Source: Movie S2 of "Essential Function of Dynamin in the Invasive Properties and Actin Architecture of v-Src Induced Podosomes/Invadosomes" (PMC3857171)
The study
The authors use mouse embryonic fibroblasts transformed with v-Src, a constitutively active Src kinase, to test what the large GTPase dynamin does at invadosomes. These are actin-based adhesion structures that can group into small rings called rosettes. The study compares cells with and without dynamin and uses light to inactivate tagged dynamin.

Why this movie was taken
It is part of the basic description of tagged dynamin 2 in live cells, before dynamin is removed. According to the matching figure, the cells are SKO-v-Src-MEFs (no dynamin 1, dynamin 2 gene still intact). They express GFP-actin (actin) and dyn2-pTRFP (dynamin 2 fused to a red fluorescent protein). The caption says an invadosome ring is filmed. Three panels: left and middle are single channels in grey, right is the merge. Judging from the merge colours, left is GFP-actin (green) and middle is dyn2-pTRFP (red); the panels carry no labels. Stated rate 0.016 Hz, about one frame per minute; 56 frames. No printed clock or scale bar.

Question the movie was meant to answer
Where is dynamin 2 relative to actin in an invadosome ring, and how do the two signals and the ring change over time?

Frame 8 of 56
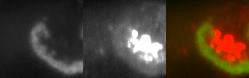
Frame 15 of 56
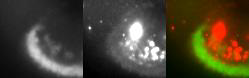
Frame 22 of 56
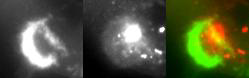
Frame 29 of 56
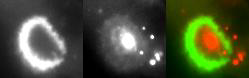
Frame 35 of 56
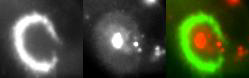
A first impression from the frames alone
A new wall is built as a nearly straight chord across the interior, turning a broken large ring into a smaller D-shaped ring. Seen: separate actin patches inside the ring (13-18) align into a strand while the lower band breaks (18-21), then thicken into a straight beaded wall that nearly closes a smaller ring (24-30). The patches were aligned before the break, so the new rear wall begins before the old one is lost. Ordinary outward expansion leaves an actin-poor interior and does not predict this. Inference: residual invadosome units, a membrane fold or a tension line may template the chord. The straightness could reflect tension or the edge of the large dynamin body beside it.

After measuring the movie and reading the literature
A broken actin ring closes across its middle
In one movie of one Src-transformed cell, a large actin adhesion ring that had opened at the top gained a new, nearly straight wall across its interior, in line with its curled free end and nearby actin spots, making a smaller, briefly closed ring that soon reopened.

First, the limits. This is one event in one cell, with half the ring outside the panel. A chord formed in 1 of 5 visible open-ring episodes, and in 0 of 5 other movies opened. Whether the wall is newly assembled, lies on the ventral side, or belongs to a fission could not be tested.

Invadosome rosettes normally widen: actin is added outside and lost inside, leaving an empty middle. The first reader saw a wall appear in that middle. It is there.

The ring's top is thin in frame 1 and open by frames 2-3. From frame 4 the arc's upper free end hooks inward, and small actin spots line the inner side by frames 8-10. So the precursor starts about nine frames earlier than reported. The arc and chord side separate from 12.5 px in frame 4 to 22 in frame 22, while the lower band stays continuous until frame 18 and drops to half in 19. The new wall precedes loss of the lower band but follows loss of the upper one, which corrects the first reader. Continuity from hook to chord is likely, not proven: the chord side dips inward in frames 13-15 and the tracked spot jumps along the line at frames 8-9. Early alignment is only rough.

In frames 24-30 the strand is beaded and straight to about 1 px over 37 px, less so in 31-33. A truly enclosed interior exists in frames 26-31, its weakest link about half of the clipped arc brightness, and is gone by 33. So the closure was weak and short, which counts against stable repair. Both free ends curl again in 43-56 without closing.

Gain changes and clipping exist but do not make this geometry. The red dynamin body overlaps the strand early, and its edge lies near the chord in frames 25-28, so it may help set the line; from frame 29 it withdraws and the chord remains. Tension or a fold cannot be judged.

Figure 1B of the paper prints, without comment, a broken arc followed by a smaller closed ring, and Figure S1A a fixed C-shaped ring with inner patches. The text passages read do not discuss a new wall. The nearest known process is rosette fission by concavity and cleavage in Src-transformed fibroblasts (PMC5765046); concave fission remains a real rival here.

What may be new is only the order, seen once: wall first, cleavage of the lower band second. I judge it a new case of a known kind.

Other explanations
1) Concave fission: the upper wall invaginates toward the lower band, then cleavage. For: a narrow crescent of spots parallel to the band before cleavage (frames 13-18); known in these cells. Against: the upper wall was open by frames 2-3 and the chord built up from separate faint spots. The right half is unseen. About 25%.
2) Actin shed from, or sliding off, the band's inner rim. For: spots in frames 8-10 sit on the inner face, and the chord side lies nearer the band in 13-15; no photoconversion. Against a whole-wall slide: band intact until frame 18 while the chord side already exists. About 12%.
3) Dorsal actin or bleed-through from the bright red body. For: no z; the body overlaps the chord in frames 16-28. Against: chord prominence peaks in frame 30, when the body's near edge is at s = 8.8 and the chord at 15.4, and it persists when the body is at mean s = -3.6 (frame 34). About 6%.
4) Display scaling or saturation. Gain changes are real, but a local ridge and closed hole are not made by them. About 2%.
On straightness only: templating by the red body's edge is NOT excluded. Its far edge lies within about 0-3.5 px of the chord in frames 25-28 (18.4, 16.4, 17.2, 14.4 against 15.0, 15.2, 14.0, 13.7). Against it as a lasting cause: from frame 29 the edge withdraws, and the chord is still straight in 29-30 and 34. Tension or membrane fold: cannot tell.

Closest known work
Nearest: PMC5765046 (opened), Kuo 2018, Biogenesis of podosome rosettes through fission, in Src-transformed fibroblasts including MEFs. Rosettes enlarge, become concave and cleave into daughters, attributed to polarised myosin II. Same: cell type, large ring to smaller ring, cleavage. Different, and all that is left as possibly new: a rear wall appearing from a curled end and separate interior spots across an already open ring before the lower band is cut, and its rapid loss. Only text passages were read; its figures and movies could not be viewed and might show the same.
PMC5979552 (opened), sealing-zone review: podosome fields behave like actin waves with fusion and fission; crescent sealing zones. No chord in passages read.
PMC3827903 (opened): crescent actin rings of trail-forming osteoclasts, rear side inside the trail; similar shape, fixed cells.
PMC3857171 (source, opened): treadmilling and the uncommented Fig. 1B.
PMC6382826: search hit, not opened.

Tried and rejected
- Registration between frames: steps under 1.5 px, but it registers the moving structure itself, so it is not an independent drift test. I now rely on arc-chord separation only.
- Red body as template: first rejected, now left open, since its far edge is close to the chord in frames 25-28.
- Absolute actin gain in the chord: display gain and clipping make it unsafe.
- Spot tracking: w jump at frames 8-9 and 1-min sampling prevent proof of identity.
- Ridge tracing before frame 16 is sparse and after 37 follows the arc's own tip; neither used for straightness.
- Closure test: no enclosed ring in open frames 40-54, a usable negative control. Holes in 33-39 are background outside the ring; those in 55-56 are 43-44 px pockets only 11-13 grey levels deep, not evidence of a second closure.
- S10 as a repeat of the chord: rejected; its C-shape closes by its ends meeting.
- Searches for ring re-closure and curling wave ends found no direct description.

